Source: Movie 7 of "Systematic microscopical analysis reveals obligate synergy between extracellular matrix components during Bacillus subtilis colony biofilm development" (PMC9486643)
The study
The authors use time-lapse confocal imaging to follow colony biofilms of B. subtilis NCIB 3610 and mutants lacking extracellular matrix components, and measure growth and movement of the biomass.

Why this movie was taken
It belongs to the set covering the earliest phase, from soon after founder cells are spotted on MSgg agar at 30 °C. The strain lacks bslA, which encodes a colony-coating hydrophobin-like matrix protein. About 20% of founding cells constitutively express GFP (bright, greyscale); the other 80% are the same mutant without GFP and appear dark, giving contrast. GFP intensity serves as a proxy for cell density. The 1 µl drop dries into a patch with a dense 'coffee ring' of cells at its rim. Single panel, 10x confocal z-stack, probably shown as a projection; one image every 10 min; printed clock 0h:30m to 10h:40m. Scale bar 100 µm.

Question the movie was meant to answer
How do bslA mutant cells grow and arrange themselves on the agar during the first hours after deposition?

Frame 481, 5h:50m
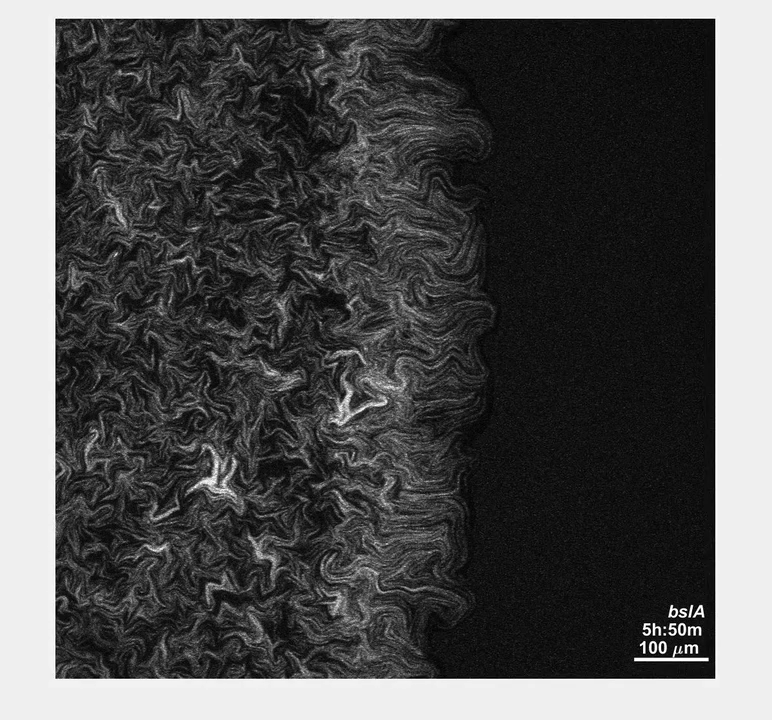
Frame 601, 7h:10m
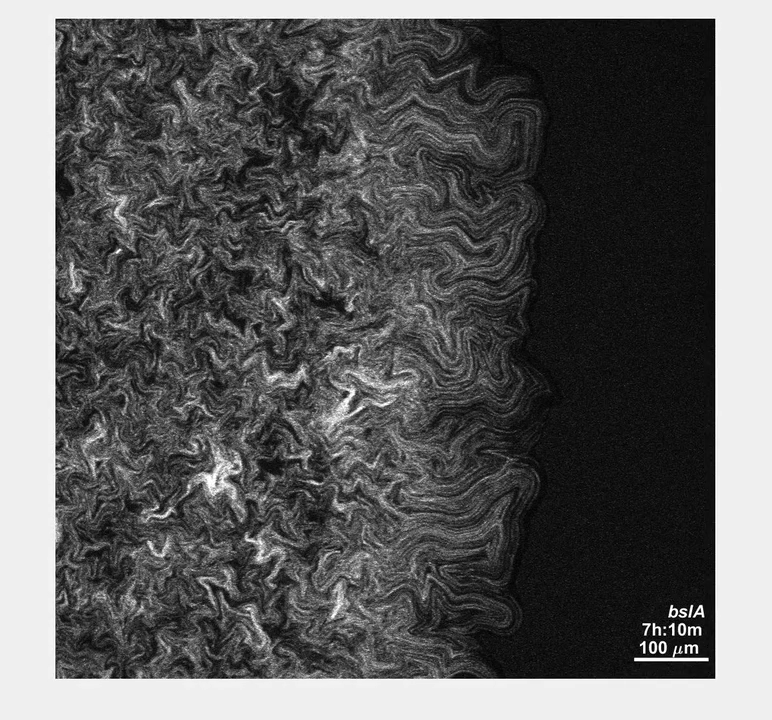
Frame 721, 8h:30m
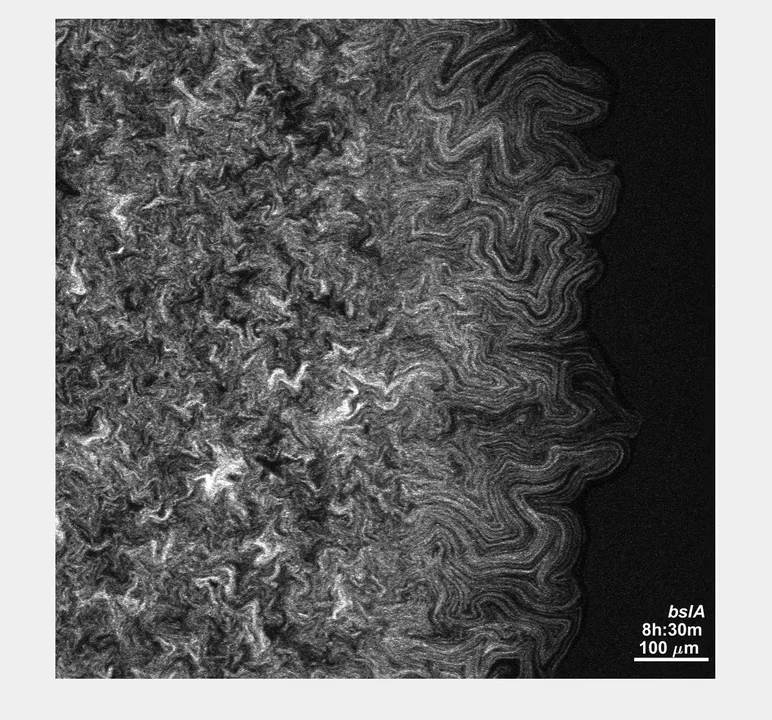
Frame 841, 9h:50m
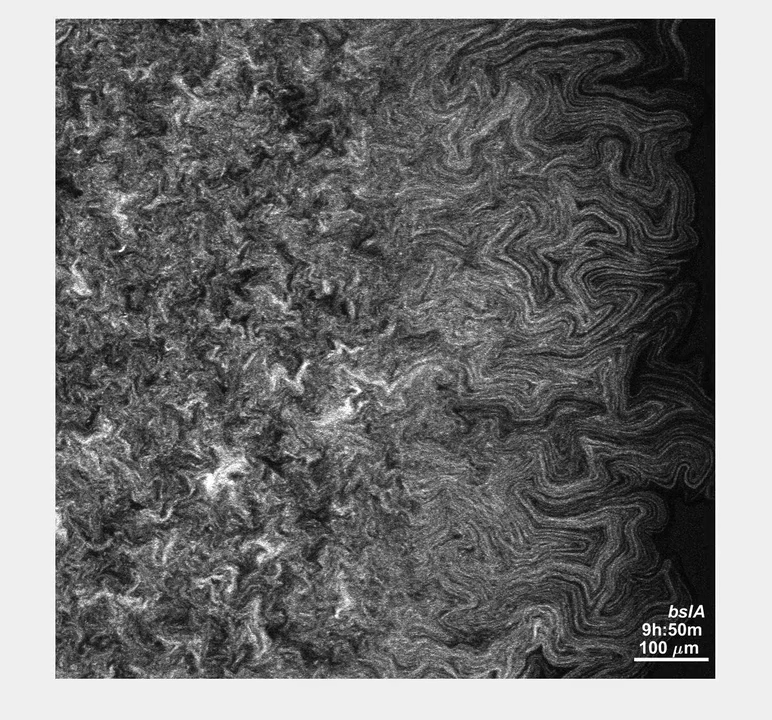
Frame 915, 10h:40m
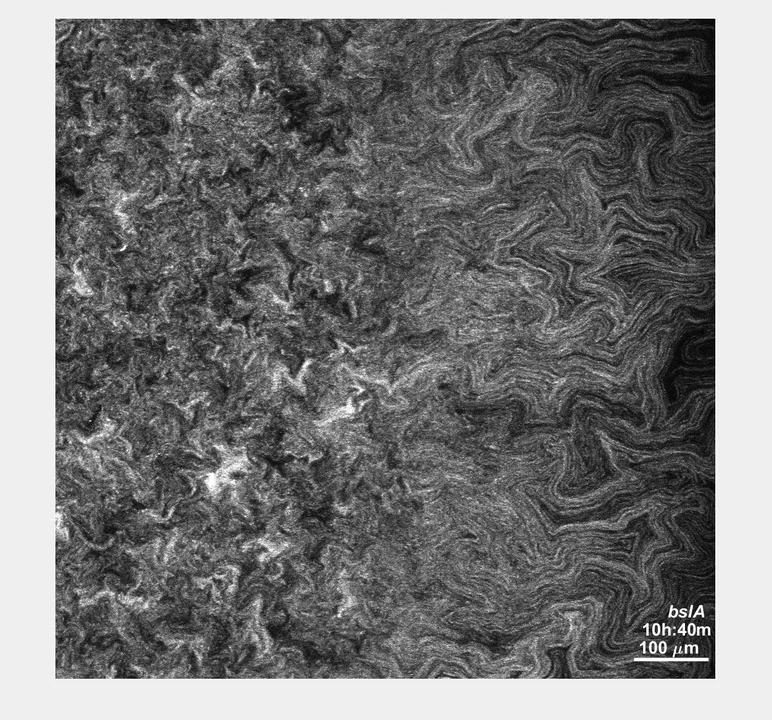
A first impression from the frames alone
Spread keeps accelerating while the inner part of the band slows, so the effective growing zone shifts outward. Seen: the notes measure front advance per 80 min rising from about 10 µm early to about 110 µm by 9h50m. After about 8h30m, chains near the old rim slow, and outward displacement builds up about twice as steeply in the outer half of the band. A fixed-width growing edge would give constant speed, and uniform growth over the whole band would not slow its inner part. Inference: the inner part diverts growth upward or stops growing, while the outer growing zone is still widening or slides more easily.

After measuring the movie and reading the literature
Colony front speeds up as its stretching zone widens
In the first hours of bacterial colony spreading, the edge moves faster and faster mainly because the strip behind it that is still stretching outward gets wider, while material near the starting line slows almost to a stop; this was seen in all four early movies measured.

What this movie cannot show comes first: it is a maximum projection of one field, with no height profile, growth reporter or full perimeter. The motion can be measured; its cause cannot.

A drop of B. subtilis dries into a patch with a dense rim, and chains then push out over bare agar. The first reader saw spread accelerate while the band nearest the rim slows. Tracking confirms both. The front moved about 25 µm/h near 4 h, 54 near 6 h and 86 near 9 h. Just outside the rim, outward motion fell from about 21 to 4 µm/h between 5.2 and 10.5 h, starting near 6 h rather than 8h30. The tracker recovered a synthetic stretch to about 0.1 pixel and the old patch stayed still. At 9.5 h the outer band stretched twice as fast as the inner band.

Even growth of the whole band would keep speed divided by width constant; it fell by more than half. A strip of fixed width would keep constant depth and speed; in 4 of 4 early movies both rose, with paired intervals excluding zero. In bslA the depth where motion falls to a quarter went from 103 to 200 µm between 6 and 8.67 h, while near-front stretch changed by only 0.04 per hour (interval -0.03 to 0.11). So most later acceleration comes from a wider contributing strip.

Limits count against a bolder claim. Earlier, near-front stretch itself rose in bslA, wild type and tapA. The other three strains are covered only to about 6 h, one field each. Widening beyond 8.67 h is not established. The early zone reaches into the old ring, which in three strains also pushed inward. Near-front stretch is less than half of what the reported 54-minute division time would give.

Why the inner part slows is open. Buckling and piling up is favoured: the paper describes it in wild type, and in chaining strain 168 the centre stops moving while its growth does not slow. Brightness here stops rising even in the fast front, so it cannot decide.

The paper credits peripheral growth and fits a straight line to front position after 10.5 h; its figure for this early phase measures only brightness in the centre. I found no early acceleration or zone width in what I read. The governing rule is known from E. coli: speed equals growth rate times the width of a buckling-limited edge layer, constant once established. This is probably the start-up phase of that rule in a chain-forming species: real and repeated, but a new case of a known kind.

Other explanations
1. Fixed-width zone simply moving outward: explains slowing at a fixed place, but predicts constant depth and speed; both rise in 4 of 4 movies. Under 5% up to 8.67 h; open later.
2. Uniform growth of the whole band: predicts constant speed/width; falls 0.77 to 0.33 /h in bslA and falls in the other three. Excluded.
3. Faster growth at the front: contributes early (bslA 0.25 to 0.32 between 5 and 6 h; WT and tapA before 4.5 h). After 6 h the CI still allows a rise of up to 0.11 /h. As main cause after 6 h about 10%.
4. Easier sliding (wetting, surfactant) postponing buckling: fits equally well, not testable here; about 25%.
5. Nutrient or oxygen loss inside: fits slowing and the brightness plateau; not separable from buckling here; about 35%, can coexist.
6. Artefact (drift, tracking, display): still interior, synthetic test, repeats; under 3%.

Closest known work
Nearest: PMC6411370 (opened, passages), E. coli: front speed is growth rate times width of a peripheral monolayer set by buckling; velocity rises over about 20 µm and is stationary after a transient, with an initial exponential monolayer phase. Same rule and still interior. Differs: constant width; here it widens for hours over 100-200 µm, in chains, from a coffee ring.
PMC12106844 (opened, passages), E. coli: verticalisation sets constant speed; monolayer width constant over 10-50 h.
PMC6533293 (opened, passages), chaining B. subtilis 168 from single cells: friction-set buckling length, centre becomes stationary though its growth does not slow. Same kind of chains and inner arrest; no front-speed or zone-width series in the passages read.
PMC9486643 (source, opened).
Left as new: a measured widening of the stretching zone with roughly fixed near-front strain during start-up in four B. subtilis fields.

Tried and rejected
TV-L1 flow gave no output, replaced by PIV. First front detector failed after 8.5 h. Distance-transform divergence in a check was about half the direct gradients and was dropped. Front positions for bslA before about 4 h (119 µm/h at 4 h) are segmentation errors; depth values after fronts are clipped unused. Late bslA: front unreliable, profiles inconsistent between time points (some show negative near-front strain), so no support is drawn from it. The last bslA point in a check uses a fit window with 2.3% of rows clipped at its end. Brightness along moving material cannot separate arrest from upward growth.

